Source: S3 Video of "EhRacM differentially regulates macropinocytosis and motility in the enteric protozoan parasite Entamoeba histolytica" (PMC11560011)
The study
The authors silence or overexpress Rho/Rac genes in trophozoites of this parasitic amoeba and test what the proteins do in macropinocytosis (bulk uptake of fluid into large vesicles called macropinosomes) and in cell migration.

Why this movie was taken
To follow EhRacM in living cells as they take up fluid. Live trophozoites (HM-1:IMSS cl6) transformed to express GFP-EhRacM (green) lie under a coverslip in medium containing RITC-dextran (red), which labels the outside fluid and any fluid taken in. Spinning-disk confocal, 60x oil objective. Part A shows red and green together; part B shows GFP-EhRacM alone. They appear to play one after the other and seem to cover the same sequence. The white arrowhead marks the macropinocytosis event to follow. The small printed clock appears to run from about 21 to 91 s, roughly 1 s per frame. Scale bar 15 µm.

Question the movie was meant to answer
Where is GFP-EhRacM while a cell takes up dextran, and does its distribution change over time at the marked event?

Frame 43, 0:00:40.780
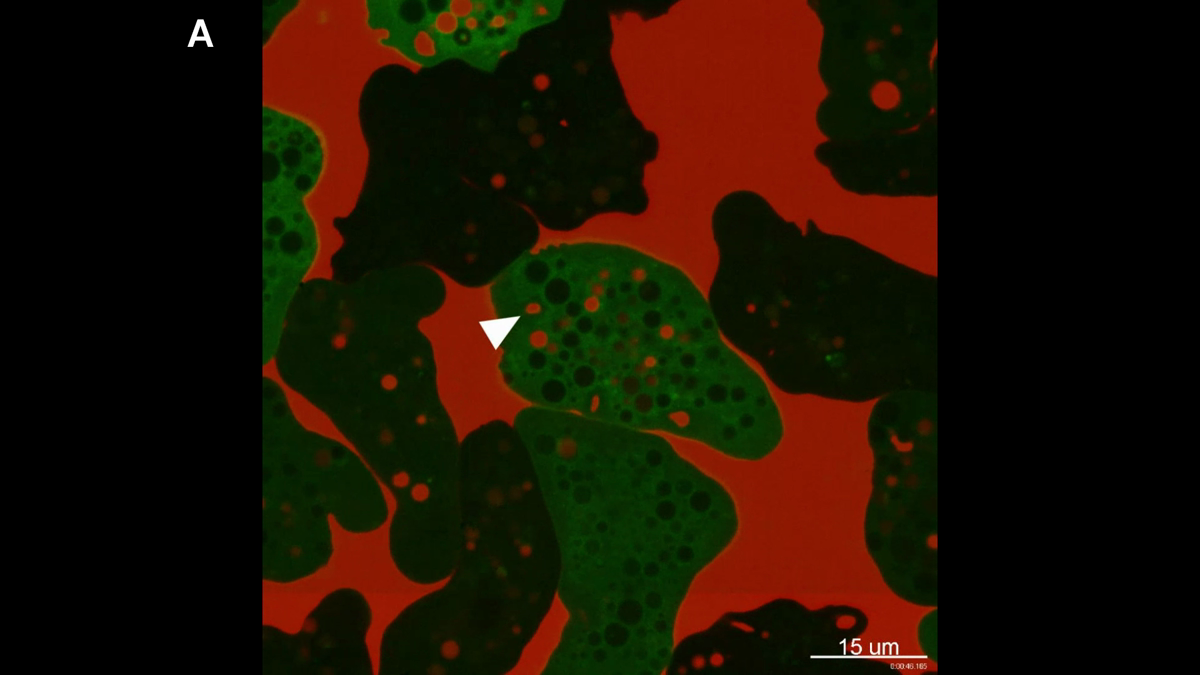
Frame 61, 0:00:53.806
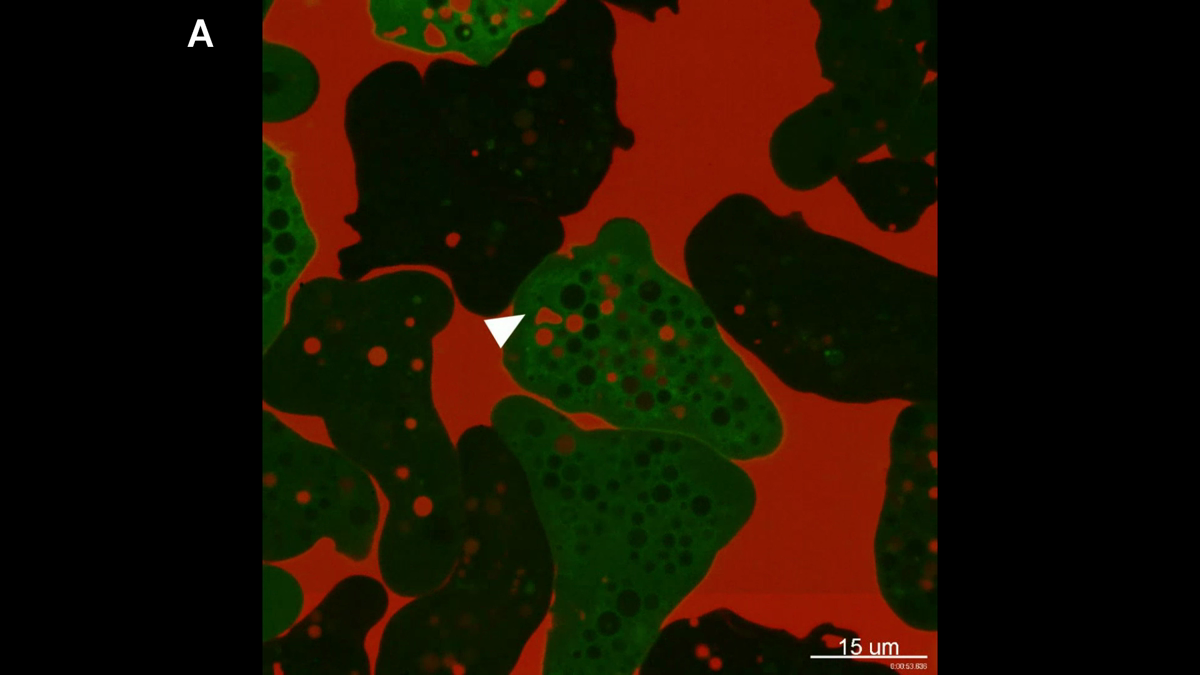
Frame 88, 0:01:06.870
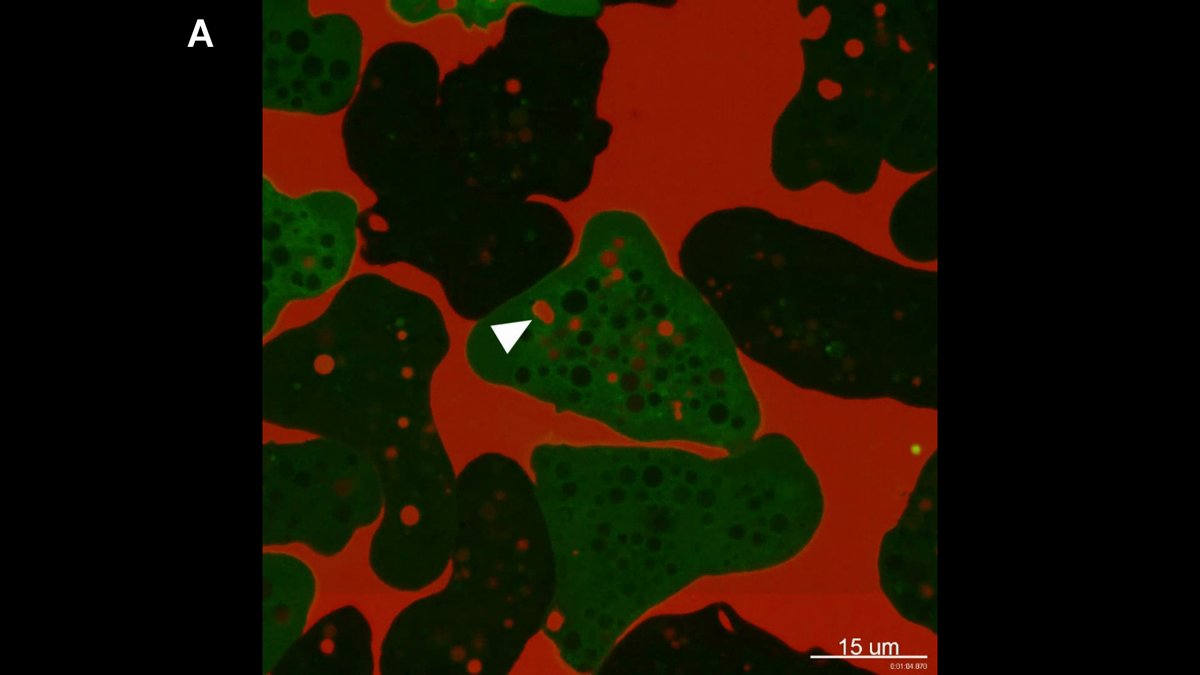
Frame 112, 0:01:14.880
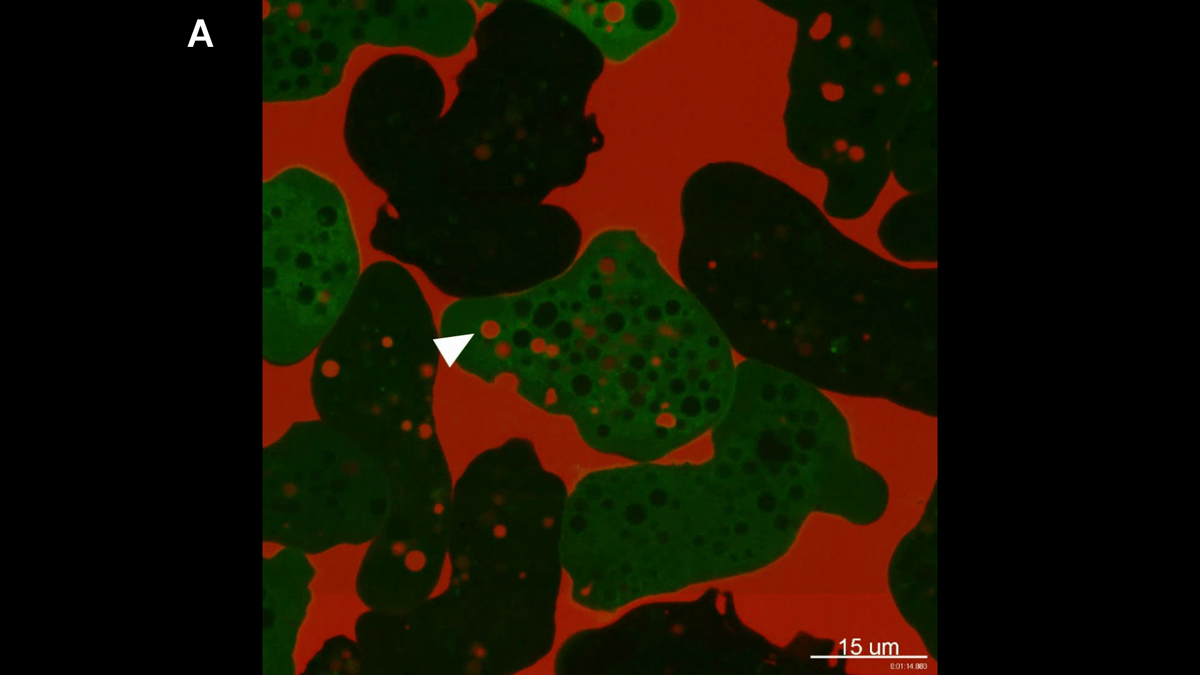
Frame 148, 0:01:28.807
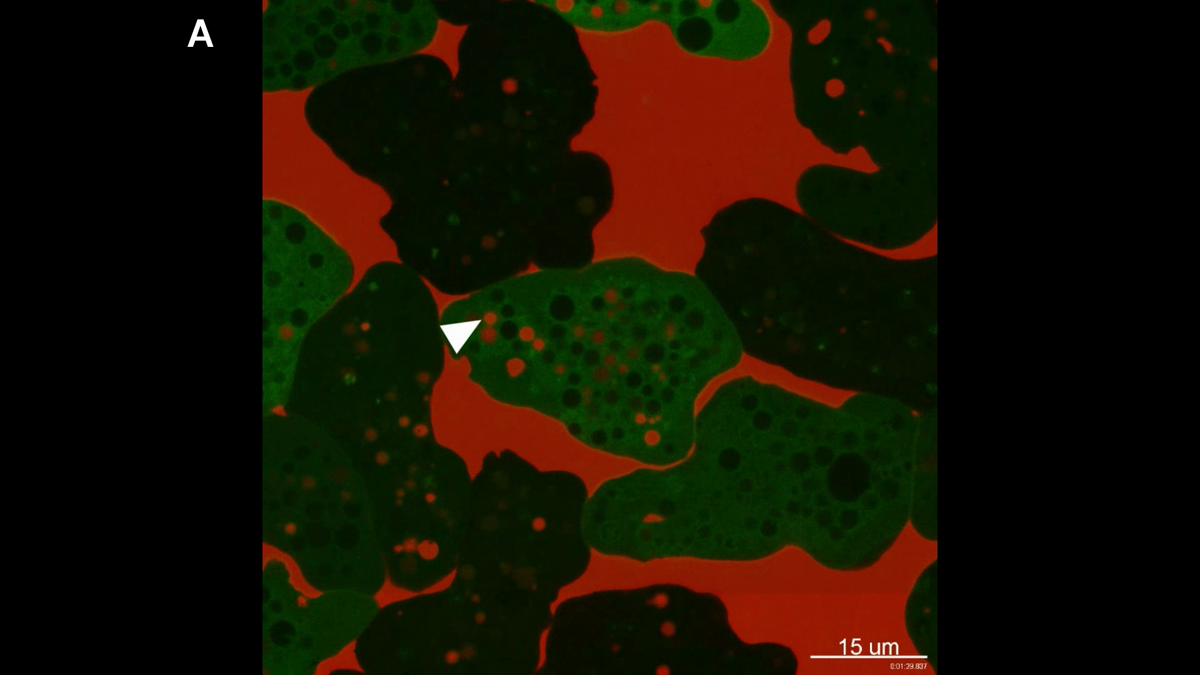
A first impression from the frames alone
New macropinosomes stay non-round for tens of seconds, and the marked one rounds at about the time its EhRacM rim appears. Seen: the marked macropinosome is angular near 54 s on the printed clock, then an oval, and round by about 76 s. Its faint EhRacM rim is first noted near 69 s. In the upper-right cell a surface notch around frame 68 is replaced by an enclosed vesicle by frame 78, which stays irregular and looks rounder only by about frame 155. Dextran-free vacuoles in the same crowded cytoplasm look round throughout, so crowding alone does not easily explain the angular shapes. Established: a bare, tense micron-sized vesicle should round quickly, and in other work EhRacM arrives after the macropinosome's actin coat leaves. Inference: a stiff coat or slack membrane holds the new vesicle out of shape, and rounding could be a label-free sign of coat loss that coincides with EhRacM arrival. Only one vesicle has usable EhRacM data, and tilting through the focal plane could mimic rounding.

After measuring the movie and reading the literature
New fluid vesicles can stay misshapen after sealing
In this amoeba, three of four freshly swallowed fluid droplets that could be followed for long stayed oval or angular for about half a minute, and in a second movie one droplet emptied out of its actin shell into a rounder one outside, much as already described in human cells.

The cause could not be tested: this movie has no actin probe, depth or perturbation, and only one vesicle gives both shape and EhRacM.

A newly swallowed droplet should become a sphere unless something holds it. The first reader saw new vesicles stay out of round and proposed that rounding marks loss of the actin coat and arrival of EhRacM.

The shape observation mostly holds. Of four vesicles followed from closure for 15 s or more, three stayed non-round for at least 26 s and one was nearly round in 5 s. The marked vesicle took about 39 s. The upper-right one held an axis ratio near 0.76 for 27 s, then rounded in under 4 s at near-constant area. Its neighbour never rounded. Clear older vesicles read 0.95-0.97, though some smaller ones read 0.83.

The timing claim does not hold in the one vesicle that can test it. GFP beside the marked vesicle is low until 47-49 s, level at about 51 s and raised from 57-60 s; rounding comes at 71 s. The paper places decoration near 42 s after the cup, close to rounding, so the gap depends on threshold.

Is the GFP-poor zone actin? Actin-rich regions in S4 are also GFP-poor, 0.88-0.94 of nearby cytosol. But S9 Fig shows that peripheral cytoplasm is GFP-poor too. The zone also fails to predict shape: one vesicle rounds while it persists, the marked one stays angular after it has gone, and a third shows little of it.

S4 gives the better support. Five clear actin shells hold lumens at 0.50-0.69, while 136 tracks without a ring have a median of 0.89, although 26 of these are also below 0.75. In one unmarked event, a curved lumen transfers through a neck into a rounder vesicle outside, and its shell remains. Fusion with an outside vesicle is possible. S12 Fig shows a similar series, which the text describes only as actin removal or dissociation.

The kind of event is known. In human cells, irregular new macropinosomes are squeezed through gaps in their actin coat and are later round (PMC8590015). What is left is a likely Entamoeba case, and an open question: does the envelope dissolve, or does the vesicle leave it? One event and one published series cannot say how often. Three-dimensional movies with dextran, actin and EhRacM over many events would.

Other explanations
1. Tilt or focal drift, about 20% as the whole cause. For: single plane; the marked section falls 236 to 120 px then rises to 315. Against: two round neighbours change little at the jump, and the upper-right vesicle rounds at near-constant area and brightness. Tilt is not excluded for that one.
2. Crowding, about 30% for the marked vesicle's later angular phase. For: it touches other vacuoles at 51-70 s, after its GFP-poor zone has gone. Against: the other two long-lived shapes lie in open cytoplasm.
3. Slack membrane without a coat, about 20%: untested.
4. Fusion. May explain the marked vesicle's area jump at 49-51 s. In S4 the outer blob is first seen apart from the shell lumen, so fusion with an outside vesicle is about 30% likely. Against: it grows as the lumen inside disappears.
5. Ectoplasm, not actin, as the GFP-poor zone in S3: about 35% (S9 Fig).
6. Segmentation artefact, <5%: clear round vesicles read 0.95-0.97.

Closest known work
PMC8590015 (opened; nearest): in human RPE1 cells new macropinosomes are irregular and look squeezed, pass through gaps in their actin/filamin coat, and are perfectly round later. Same: sequence and geometry. Left as new: only that a similar sequence is seen in Entamoeba (1 S4 event plus the S12 series), and a clock for shape (3 of 4 vesicles, 26 s or more).
PMC13327543 (opened, passages): Entamoeba follow-up; EhGEFM about 80 s, F-actin about 1 min; no shape result in those passages.
PMC5986921 (search only, not opened): cited for the roughly 1 min F-actin coat in Entamoeba; whether it reports shape is unknown, which limits any claim of novelty.
PMC8236918 and PMC4359923: search abstracts only.

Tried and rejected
Rounding coincides with EhRacM arrival: not supported by the one usable vesicle. 
GFP-poor zone as a label-free coat marker that predicts shape: failed in S3. 
GFP profile in the upper-right cell: signal at floor, unusable. 
Of 17 automatic closure candidates, several were gaps between cells and were dropped after inspection. 
First S4 correlation over all frames (rho -0.18) was pseudo-replicated. One S4 object had a shell value near 1.4 with AR about 0.85, but it is a punctum. In one S4 track AR rose from 0.65 to 0.96 as its weak ring signal fell from 1.15 to about 1.05; too weak to count.

